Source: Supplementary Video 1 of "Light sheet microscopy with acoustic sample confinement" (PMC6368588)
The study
The authors build a sample chamber with two facing ultrasound transducers into a compact light sheet microscope, so that living embryos and larvae (amphioxus, ascidian, zebrafish) can be held in liquid without contact or agarose gel while they are imaged.

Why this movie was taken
It is a time-lapse of an amphioxus (Branchiostoma lanceolatum) embryo with its chorion (fertilization envelope), held in the acoustic trap. The text cites it with a still of an early gastrula; the stage of the movie itself is not stated separately. Amphioxus embryos were stained with Alexa Fluor 555-conjugated wheat germ agglutinin (WGA, a membrane stain), shown in greyscale. In the matching still, one long exposure covers the axial scan, giving a projection through depth; the movie was probably taken the same way. Single panel, 100 frames, printed clock 00:01 to 01:40, one clock unit per frame; whether this is min:s or h:min is not stated. Scale bar 50 µm.

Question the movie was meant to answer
What do the shape and position of the embryo and its chorion look like over time in the acoustic trap?

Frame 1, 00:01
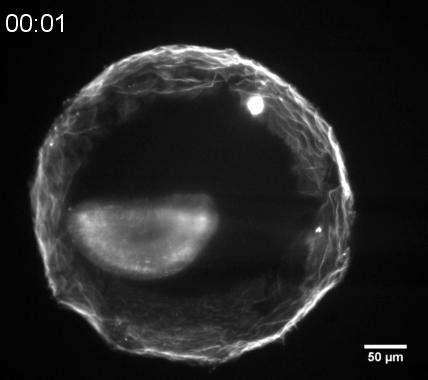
This amphioxus embryo is developing inside its chorion, the envelope that lifts off the egg at fertilization and encloses a fluid-filled perivitelline space. WGA binds N-acetylglucosamine and sialic acid on glycoproteins, so it marks both the embryo's cell surfaces and the sugar-rich chorion. The chorion appears as a wrinkled, fibrous shell about 370 µm across, and its fluid is dark because little there binds the lectin.

The embryo, roughly 170 µm wide, sits off-centre and close to one side of the shell, as expected if it is free in the fluid. One face is flat and the opposite one domed, which fits an early gastrula. At that stage in amphioxus, the vegetal plate, the future endoderm and mesoderm, flattens and then folds inward, while the domed side is prospective ectoderm. The dimmer centre may be blastocoel or an early concavity, but a projection through depth cannot settle this. The intense body of about 20 µm near the chorion could be a polar body, a shed cell or stained debris.

Ultrasound holds the sample without agarose. The movie tests whether chorion and embryo stay in place and keep their shape; it may also show whether the embryo moves independently inside its shell. One frame cannot yet tell us.

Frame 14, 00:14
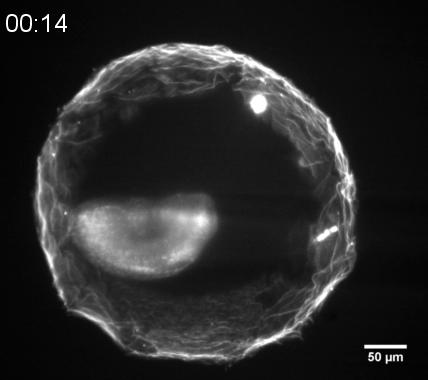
The chorion turns slightly in the trap and then begins to swing back, while the embryo inside barely moves. Its folds redistribute around the rim, most clearly at the kink on the embryo's side, which moves by roughly 20 µm, mostly in the first few clock units. The round body shows the reversal: it shifts about 9 µm toward the wall by 00:08, then returns about 5 µm by 00:14. The shell keeps its size and rounded form. This is probably a slow roll or tilt around the orientation where acoustic forces balance, perhaps with slight flexing of the wall.

A roll or tilt would also explain the rod, about 25-30 µm long, that appears beside the far wall by 00:03, and the hooked strand near it. Both brighten until about 00:09 and then dim as the shell swings back. They are probably chorion folds or stained debris entering and starting to leave the scanned depth, since such abrupt appearance does not suggest growth.

The embryo keeps its flat and domed faces, suggesting that the perivitelline fluid only loosely couples it to the shell. Its cells show no clear further infolding; with the time unit unknown, that cannot tell us how fast gastrulation is proceeding.

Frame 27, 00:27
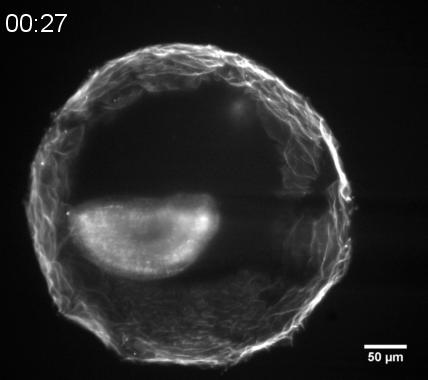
The chorion keeps swinging back the way it came and passes its starting orientation, while the embryo stays almost still, which supports the earlier roll-or-tilt reading. The rod beside the far wall fades and is gone by 00:21. The round body shrinks, blurs and dims to a faint haze, drifting about 25 µm away from its earlier place near the wall. The shell and embryo stay bright, so bleaching is unlikely; both objects have probably been carried below or above the scanned depth. New folds and a taut, hook-ended ridge appear in the wall between them, as expected if a fresh part of the shell is turning into view.

Because the body moves while the embryo does not, it is probably lying on or near the chorion; this weakens the idea of a polar body still attached to the embryo.

The whole shell shifts by only some 5–10 µm and keeps its size, so the trap holds its position better than its orientation. The embryo's cells show no clear further infolding.

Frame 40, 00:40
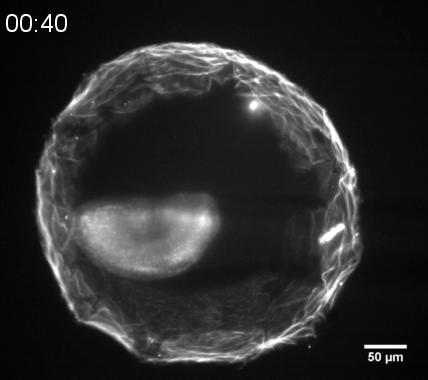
The chorion turns forward again toward an earlier orientation, so it is rocking rather than rolling steadily one way. It stays almost still until about 00:36, begins to shift by 00:38, and makes most of the move by 00:40. The round body comes back into focus and moves about 20 µm toward the wall, while the rod reappears beside the far wall. Their joint return suggests both ride on or near the shell and had only left the scanned depth. A brief disturbance, acoustic streaming or a switch between two stable orientations could cause the jump.

The shell's corners travel about 20–25 µm, but its outline shifts only about 10 µm and stays nearly round. The embryo's wall-facing end retracts slightly in view, perhaps through a small tilt; its other end stays put. Amphioxus embryos are described as rotating inside the envelope once their ectoderm grows cilia after gastrulation (PMC8174843). This embryo does not spin, but that says little about its stage: in another video of the same study, a chorion turns through full circles around an embryo that keeps its orientation. Its central dim zone looks slightly clearer, but tilt could explain that without infolding.

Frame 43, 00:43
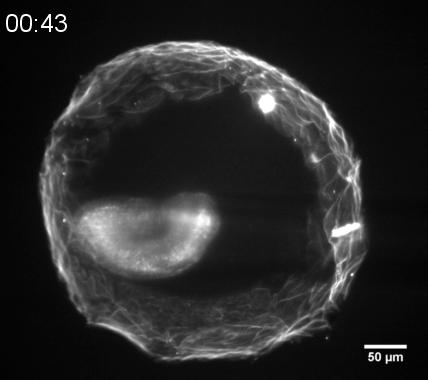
The chorion keeps rocking in the same sense as at 00:40, so that jump did not end in a new resting position. The round body nearly regains its original width of about 20 µm, mostly by 00:42, supporting the view that it had left the scanned depth rather than shrunk. It travels about 15 µm toward the wall, slowing as it goes. The rod also shifts about 15 µm, and the hooked strand sharpens again, as expected if all three turn with the shell.

The rod swings by roughly 15°, more than the outline appears to turn. Probably an out-of-plane tilt changes its projected angle, although loose attachment could do the same.

The shell's outline moves only about 5–10 µm, so the trap still restrains drift better than rotation. The embryo stays in place, again showing weak coupling through the perivitelline fluid, but its view is changing: the surface looks more granular, and the flat face begins to dip at its middle, from about 5 to 8–9 µm. Because this starts with the shell's jump, a small tilt or depth shift of the embryo is likelier than infolding.

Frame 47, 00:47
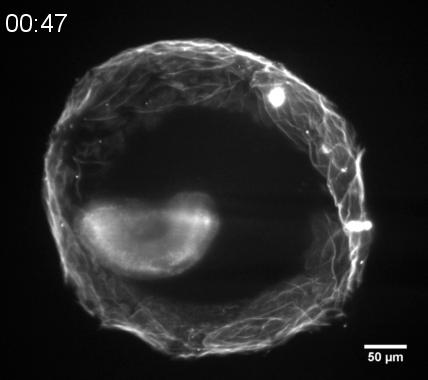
The chorion keeps turning in the trap at a fairly steady pace, so the rocking has neither stopped nor reversed. The round body and the rod each travel about 14–15 µm, roughly 3.5 µm per clock unit, while the shell's outline moves only some 5 µm. Fresh folds emerge in the wall below the rod, and the kink near the embryo shifts about 15 µm, which again fits a tilt bringing new shell into view more than drift of the whole sample.

The rod swings until it lies nearly perpendicular to the wall by about 00:46, and its outer end now projects beyond the chorion. It is therefore probably debris stuck to or through the shell, and less likely a chorion fold as I first allowed.

The embryo's far end stays put and its wall-facing end shifts by only a few micrometres, so the perivitelline fluid still passes on little of the rotation. Its surface looks less granular, and the dip in its flat face deepens from about 9 to 12 µm. This could be the vegetal plate bending inward, but the change comes while the shell is turning, so tilt or a change of depth is the simpler reading.

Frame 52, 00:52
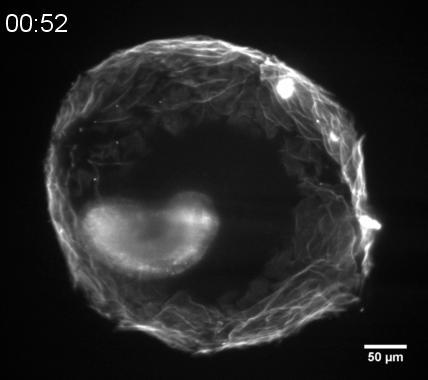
The chorion keeps rolling in the same sense, slowing slightly, to about 3 µm per clock unit at the round body. Specks on the shell beside the embryo, the round body and the rod all shift in broadly the same direction, by about 15-20 µm, while the outline moves only some 6 µm. An in-plane spin would carry opposite sides in opposite directions, so this is mainly a roll about an axis lying near the image plane. Faint folds spread inward beside the far wall from 00:48, probably as another part of the shell enters the scanned depth.

The rod now sits almost wholly beyond the wall and looks shorter. It is therefore probably stuck to the chorion's outer surface, rather than piercing it, and tilting out of plane.

The embryo barely moves along the image plane. The dip in its flat face deepens a little more, from about 12 to 15 µm, beside a dim rounded lobe at one end, possibly an out-of-focus blastopore lip. Since the dip has grown together with the shell's roll, a tilt that brings an existing hollow into profile explains it as well as new infolding does.

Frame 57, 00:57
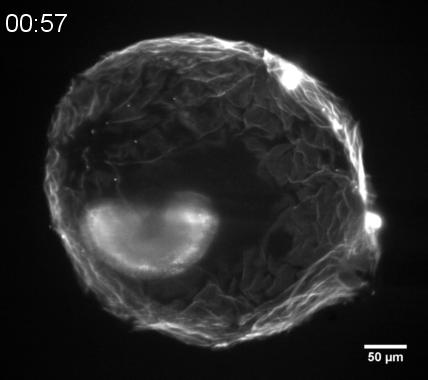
The chorion keeps rolling at a steady pace, and its specks now show the geometry. Those lying over the shell's interior travel 22-24 µm, while those nearer the rim and the round body move about 15 µm. A surface turning about an axis near the image plane should show this gradient, and on a shell about 370 µm across it means a turn of at least 7°. Corners on the rim below the embryo also slide some 20 µm, so the axis is probably oblique.

The rod shortens to a round spot about 20 µm wide, as if now seen nearly end-on, which supports its tilting out of plane.

The dark window in the shell shrinks as faint folds spread inward, even though specks on them move outward. A rigid sphere turning in place would not do this, so a flatter region is probably turning into the scanned depth, or the shell is drifting along the viewing axis.

The embryo stays put, though its wall-facing end draws in by some 5–8 µm. The dip in its flat face stops deepening, at about 13–15 µm. The dim centre reaches nearer the face but is slightly less dark, as expected if shell folds now overlie it, so this interval gives no sign of further infolding.

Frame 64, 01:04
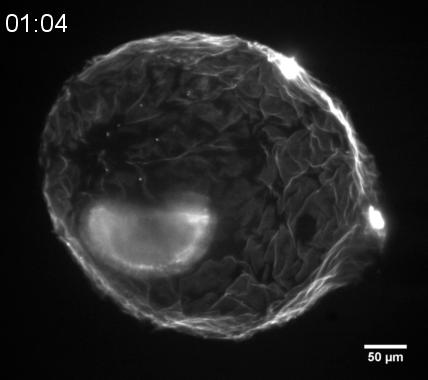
The chorion keeps rolling in the same sense without slowing: a speck just beside the embryo's flat face travels nearly 30 µm, about 4 µm per clock unit, while the round body near the rim shifts only about 9 µm. On this shell that is at least 9° of turn, and it supports an axis near the image plane.

The dark window fills with faint folds mostly between 00:59 and 01:01, too abruptly for steady rolling alone. The shell has probably also drifted along the viewing axis, bringing its cap into the scanned depth. The loose folds between the round body and the rod merge into a taut line, as a sheet turning edge-on would. The rod lengthens again, now roughly along the wall, as expected after passing end-on. The outline is also lengthening toward the rod while narrowing across, either because an irregular shell shows a longer side or because the slack wall is being deformed.

The embryo stays nearly in place, and the dip in its flat face holds at about 13–15 µm. Its dim centre looks less distinct, probably because shell folds now lie over it, so this is not evidence that the cup has closed.

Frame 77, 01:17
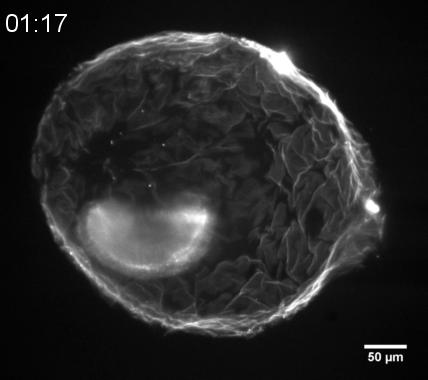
The chorion's roll slows, stops and starts to turn back. The speck beside the embryo's flat face moves about 2-3 µm per clock unit until 01:08, halts by 01:12–01:13, then curves round and begins to retreat. Folds over the shell's interior do the same: they advance about 12 µm toward the far rim by 01:12, then drop back a few micrometres by 01:17. Restoring acoustic forces or a change in streaming could turn it.

The round body and rod, both at the rim, slip about 8-15 µm along it and have not yet turned back. The specks thus bend round rather than simply retrace their path, so the axis of the roll is probably swinging as it reverses. The taut line between the two bodies splays into strands from 01:06, with folded wall visible outside it, as expected if that crease has turned just past edge-on. A bulge beside the rod comes into clearer profile.

The embryo moves only a few micrometres. The dip in its flat face holds at about 15–17 µm while the shell changes direction. It therefore does not simply follow the shell back, but this interval adds little new infolding.

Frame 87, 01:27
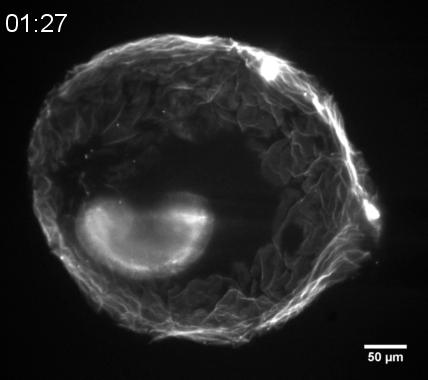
The chorion, having begun to turn back just before 01:17, now rolls in the new direction and gathers speed. Specks near the embryo and folds across the shell all slide the same way, away from the far wall and toward the embryo's side, by about 33-40 µm. The speed roughly doubles, from 2-3 to over 5 µm per clock unit, and the turn is at least 10-12°. The earlier slowing was therefore a turning point in the rocking, not settling.

The round body moves about 16 µm along and then inward from the rim with the folds, while the rod barely shifts but lengthens. The body and folds moving together suggest they share one face of the shell, with the rod close to the edge.

Faint folds over the centre vanish mostly between 01:22 and 01:25, probably because the shell's cap leaves the scanned depth again through axial drift or tilt.

The embryo stays within a few micrometres. Its cup-like dip looks clearer, but with less shell overlying it, this cannot be read as further infolding.

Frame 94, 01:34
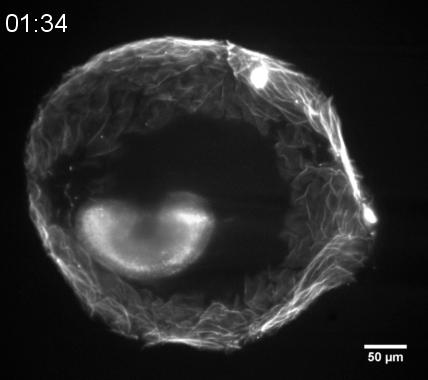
The chorion keeps rolling the same way but loses speed: specks beside the embryo slow from about 5 to 2 µm per clock unit as they slide some 23-25 µm toward the embryo's side. The round body travels about 15 µm inward and the rod at the rim only about 5 µm, the gradient expected of a roll about an axis near the image plane. The body now lies clear of the rim with stretched strands beside it, because the edge-on crease has opened into a fibrous sheet. This supports the body and specks sharing one face.

Faint folds bordering the dark window disappear mostly between 01:29 and 01:31, while nearby folds barely move, probably because more of the shell's cap leaves the scanned depth.

The outline shifts about 5-8 µm, but the embryo stays within a few micrometres. Its dim centre sharpens over the same interval while the dip in its face gains only about 1 µm, so less overlying shell or a depth shift remains likelier than infolding.

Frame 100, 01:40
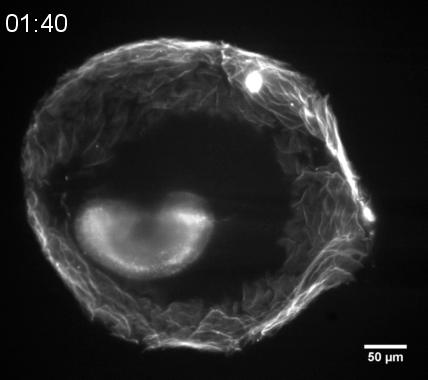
The chorion keeps rolling in broadly the same sense but slowly, so the trap has not brought it to a stable orientation by the end of the movie. Specks beside the embryo slide about 12-13 µm, a steady 2 µm per clock unit, while the round body moves about 8-9 µm and the rod only about 3 µm. That is a turn of at least 4°, again with the displacement gradient of an oblique roll. Weak streaming or a small acoustic torque probably drives it. Fluid moved by the embryo's own cilia could also turn a shell, but cilia are described only after gastrulation (PMC8174843); this movie cannot separate these causes.

The shell's embryo-side edge moves outward 3–4 µm and the embryo only about 1 µm, so little of this is drift of the whole sample.

The embryo keeps its domed face and a cup-like dip of about 19 µm, as expected for an early gastrula, with no measurable infolding here. Across the movie, the trap keeps the sample in view, but the chorion's centre has wandered by up to about 38 µm and its outline has become elongated. The shell rocks around an embryo that largely does not follow.

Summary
An amphioxus embryo, probably an early gastrula, lies free in fluid inside its chorion while ultrasound holds the sample. WGA marks glycoproteins on both embryo and shell. The chorion rocks throughout: it turned one way until about 00:08, swung back until about 00:30, jumped forward at 00:38–00:40, and kept rolling until it halted at about 01:12–01:13. It then turned back, fastest near 01:27, and was still creeping at 01:40. The round body and rod moved mostly with the shell. The embryo did not follow this rocking, so the perivitelline fluid couples them weakly.

Comparing the whole movie shows two slower changes. The embryo's flat face became a cup: its dip was about 6 µm at 00:01 and 4 µm at 00:37, rose to about 15 µm by 00:52, then crept to about 19 µm by 01:34, while the embryo narrowed from about 175 to 160 µm. Most of the dip appeared as the shell jumped and rolled, together with a change in the embryo's surface texture. That timing favours tilt or a change of depth, although vegetal infolding may contribute. The chorion's outline went from about 382 × 375 µm to 415 × 360 µm by 01:17, with its projected area nearly constant.

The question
Partly answered. The trap keeps the whole sample in view: the chorion's centre wanders by up to about 38 µm (00:27 versus 01:10), a tenth of its diameter, while the embryo's edges move about 15 µm or less. Orientation is not fixed, as the shell's landmarks show (00:40, 00:52, 01:17, 01:40). The chorion begins nearly round and becomes elongated from about 00:40, with a pointed bulge near the rod. The embryo keeps its domed side while its opposite face becomes cupped. A projection cannot separate real shape change from a turned, irregular shell or tilted embryo. Without an untrapped control or a known time unit, neither stability nor developmental rate can be judged fully.

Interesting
1. The embryo's face becomes cupped, mostly between 00:40 and 00:52. At 19 °C the flattened, invaginated and cap-shaped gastrula stages are about an hour apart (PMC8174843), so 100 minutes could hold real invagination but 100 seconds could not. A step that coincides with the shell's jump, then near-plateau, looks more like a tilt; low to moderate confidence in infolding. Test with separated z-stacks, a known interval and agarose-held or free siblings.

2. The embryo holds its place while its chorion rolls and drifts. The study's other videos show the same: with several embryos in one trap, a shell turns fully about every 39 clock units around an embryo that keeps its orientation. Its own weight, or acoustic force acting on it, may hold the embryo. Streaming may turn the shell; cilia could do so in older embryos, since one video's title reports rotation speeding up with age. The weak coupling is well supported; the cause is a guess. Test by switching the sound off, varying its power, stopping cilia, and tracking beads in the perivitelline and outer fluid.

3. The chorion is creased, and its outline becomes elongated and pointed. It may be a slack envelope that acoustic pressure or osmotic change deforms, or an irregular shell seen from a new side. Low confidence in true deformation. Test by measuring surface and volume in 3D while changing ultrasound power or medium osmolarity, with an untrapped control.

